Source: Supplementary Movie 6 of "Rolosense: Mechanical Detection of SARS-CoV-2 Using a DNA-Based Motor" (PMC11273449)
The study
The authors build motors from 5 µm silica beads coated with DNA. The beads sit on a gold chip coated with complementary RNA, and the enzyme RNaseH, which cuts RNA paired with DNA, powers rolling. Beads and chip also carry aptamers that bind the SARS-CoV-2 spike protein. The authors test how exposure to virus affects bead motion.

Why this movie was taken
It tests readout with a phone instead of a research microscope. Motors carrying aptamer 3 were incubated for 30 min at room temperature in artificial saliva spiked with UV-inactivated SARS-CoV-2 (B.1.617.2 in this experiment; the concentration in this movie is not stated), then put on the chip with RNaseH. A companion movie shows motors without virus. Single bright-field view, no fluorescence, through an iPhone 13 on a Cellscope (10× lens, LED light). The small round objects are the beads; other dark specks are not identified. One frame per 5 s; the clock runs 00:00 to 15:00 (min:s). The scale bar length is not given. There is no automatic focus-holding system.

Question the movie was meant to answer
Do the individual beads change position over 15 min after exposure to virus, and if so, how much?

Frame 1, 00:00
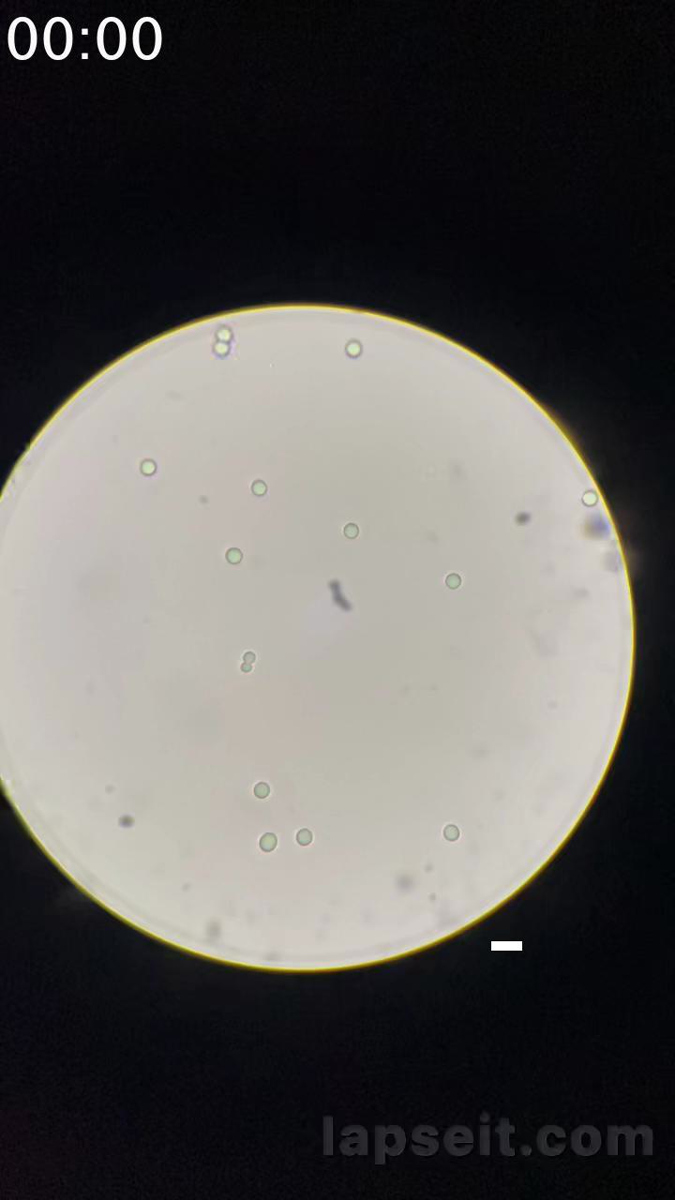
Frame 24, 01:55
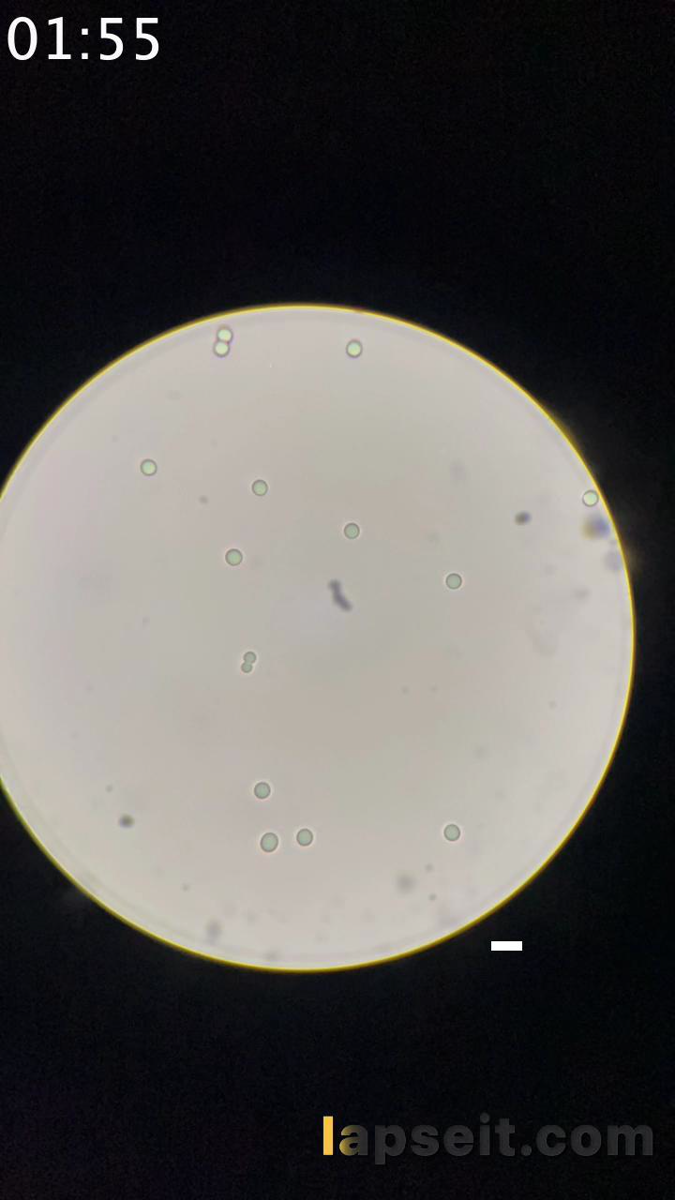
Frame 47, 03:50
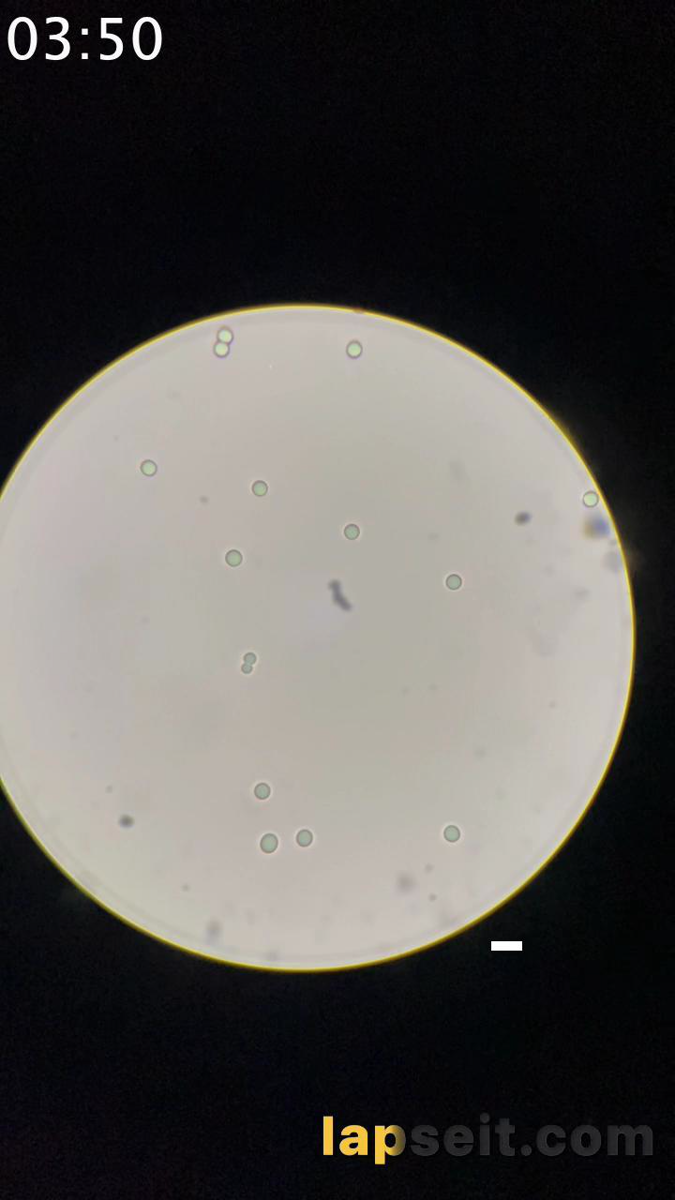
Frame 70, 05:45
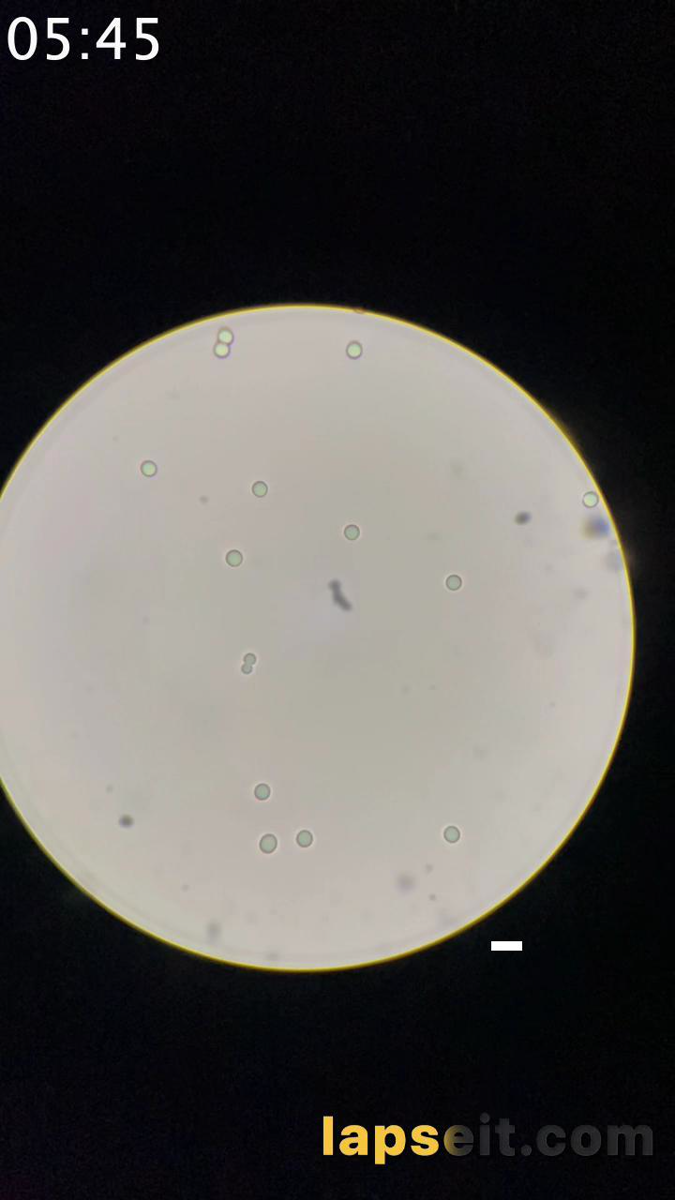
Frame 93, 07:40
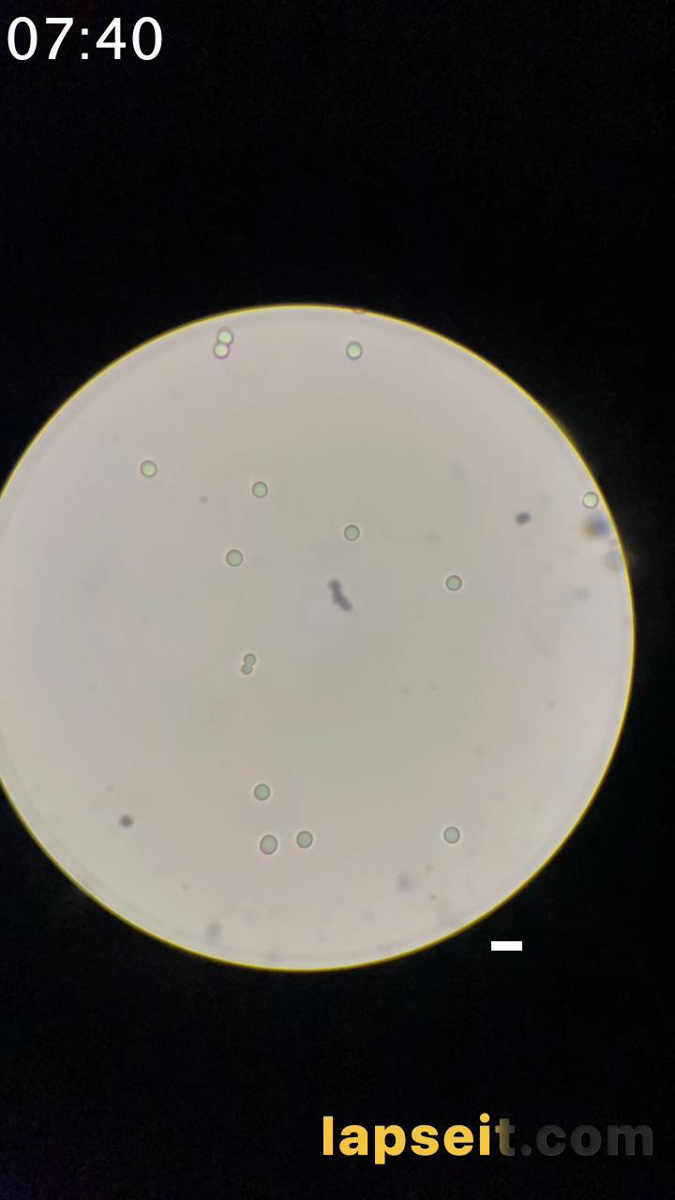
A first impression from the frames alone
Stall without escapees: none of about thirteen motors rolls. Frames show every motor-sized bead keeping its place relative to its neighbours for 15 min, apart from a shared slow shift. Chance loading by virions, or patchy enzyme activity, would be expected to leave some beads free and others stalled. Complete uniformity suggests either a virus dose that loads nearly every bead or a cause common to the whole chip, such as inactive RNaseH, a saliva effect or nonspecific sticking. In the virus-free companion, 40 of 43 followed beads ended more than half a micrometre from their start, so a general failure of the motors is less likely. The cause is inference.

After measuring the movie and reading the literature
Stalled beads: some locked, some on a leash
In one phone movie taken after exposure to virus, none of eleven well-tracked objects rolled away in 15 minutes, but six were nearly rigid while five jiggled about as much as unexposed motors over 5 seconds without getting anywhere, as if on a short leash.

What cannot be tested comes first. The movie has no enzyme-free chip, no virus release and no RNA channel, so the cause of the stall is inferred from the paper's other experiments.

The stall is real. All 11 well-tracked objects shift together by about 1 µm while specks in the optics stay put, so the chip drifted. Without that shift, 11 of 11 end within 0.2 µm of their start; a less favourable drift estimate puts one at 0.33 µm. The same tracker finds 41 of 43 virus-free beads beyond 0.3 µm.

The absence of escapees is less surprising than the first reader thought. The movie was at 10^7 copies/mL, the highest dose plotted, where Figure 5b shows every phone-tracked motor below about 0.55 µm. Eleven objects could easily miss a minority: the microscope scores about 80% stalled at that dose, Figure S11 has a tail of escapees, and in Movie 4, with both viruses, 10 of 23 objects exceeded 0.3 µm. Saliva alone does not stop motors, and loaded motors roll without chip aptamer. A virus brake is the best account.

The premise of uniformity fails at finer scale. Over 5 s, six objects move 21-30 nm and five move 73-163 nm; virus-free beads move 90 nm (median; minimum 73). Over 10 min the five reach only 133-258 nm, virus-free beads 1,742 nm. None of 43 virus-free beads has so flat a curve. The jiggle is true motion: opposite rims of each of the five move together, and an injected jitter is recovered. The beads move independently.

Several results weaken the split. A touching pair lies between the groups, a rim bead is quiet but creeps, and two of the five creep. Jigglers cluster in the lower field, 4 of 4 against 1 of 7, which patchy enzyme could explain. Two virus-free beads are nearly as confined.

My inference is that jiggling beads are held by few bonds above cleared RNA, since stalled motors in Figures S11 and S20 mostly sit over dark spots without tracks. Locked ones may be multiply bridged, on uncut RNA, or stuck. No bond was counted.

Fuel-free Rolosense already reports virus-confined motion of similar beads. What is left as new is the difference among stalled enzyme-powered motors, in one compressed phone movie and 11 objects. I found no mention of it in the source.

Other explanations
(1) Dead or patchy RNaseH: about 12% for the whole stall; higher, about 30%, for the locked group alone. For: locked objects (21-30 nm at 5 s) are quieter than all 43 virus-free beads (minimum 73 nm), and jigglers cluster in the lower field, as patchy enzyme would give. Against: five beads are loose; dose series in the paper.
(2) Saliva effect: about 3%; companion is in saliva and moves.
(3) Nonspecific sticking: about 5% for all, plausible for some locked ones.
(4) Jiggle is an artefact of tracking or vibration: now about 4%. Opposite rims move together in 5 of 5, injected jitter is recovered, beads are uncorrelated.
(5) Video compression hides small motion in the locked objects: about 10%. Injection on decoded frames does not test the codec. Fixed specks are about equally noisy in both movies (11-16 and 14-19 nm), and 43 of 43 virus-free beads show jitter through what appears to be the same pipeline.
(6) A continuum of looseness and not two groups: about 35%, given the two intermediate touching beads and small N.

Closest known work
Nearest opened: PMC12670994, Fuel-Free Rolosense (opened in part). Same group's 5 µm aptamer beads without enzyme; virus gives free, restricted and switching motion, persistently restricted within about 500 nm, attributed to multivalent bridging. Same: virus-confined jiggling. Left as new: in enzyme-powered motors, stalled beads differ, some locked and some jiggling at the unexposed 5-s level.
PMC11273449 (opened; source): same stall, dose series and limit; sub-threshold beads pooled.
PMC6026194 (opened in part): tethered particles whose mobility reports single bonds. Same physics; no motor, no virus.
PMC11273450 (opened): commentary, brake mechanism only.
PMC13046394: search abstract only, tethered motion for HIV pseudovirus.

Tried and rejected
Shared shift as motor motion: common to all objects, absent in fixed specks. Field distortion: affine fit leaves <=0.12 µm. Repeated frames: none. Shared vibration or flow: no correlation between beads. Higher noise in the companion: specks differ slightly. Drift reference flattering the quiet beads: it did, 17-19 nm became 24-25 nm for two beads when left out, without changing the split. Centroid as net-displacement measure: gave up to 0.38 µm for quiet beads, probably illumination drift since the template tracker disagrees; used only for jitter. Movies 3 and 4 for jitter: overlays prevent it.

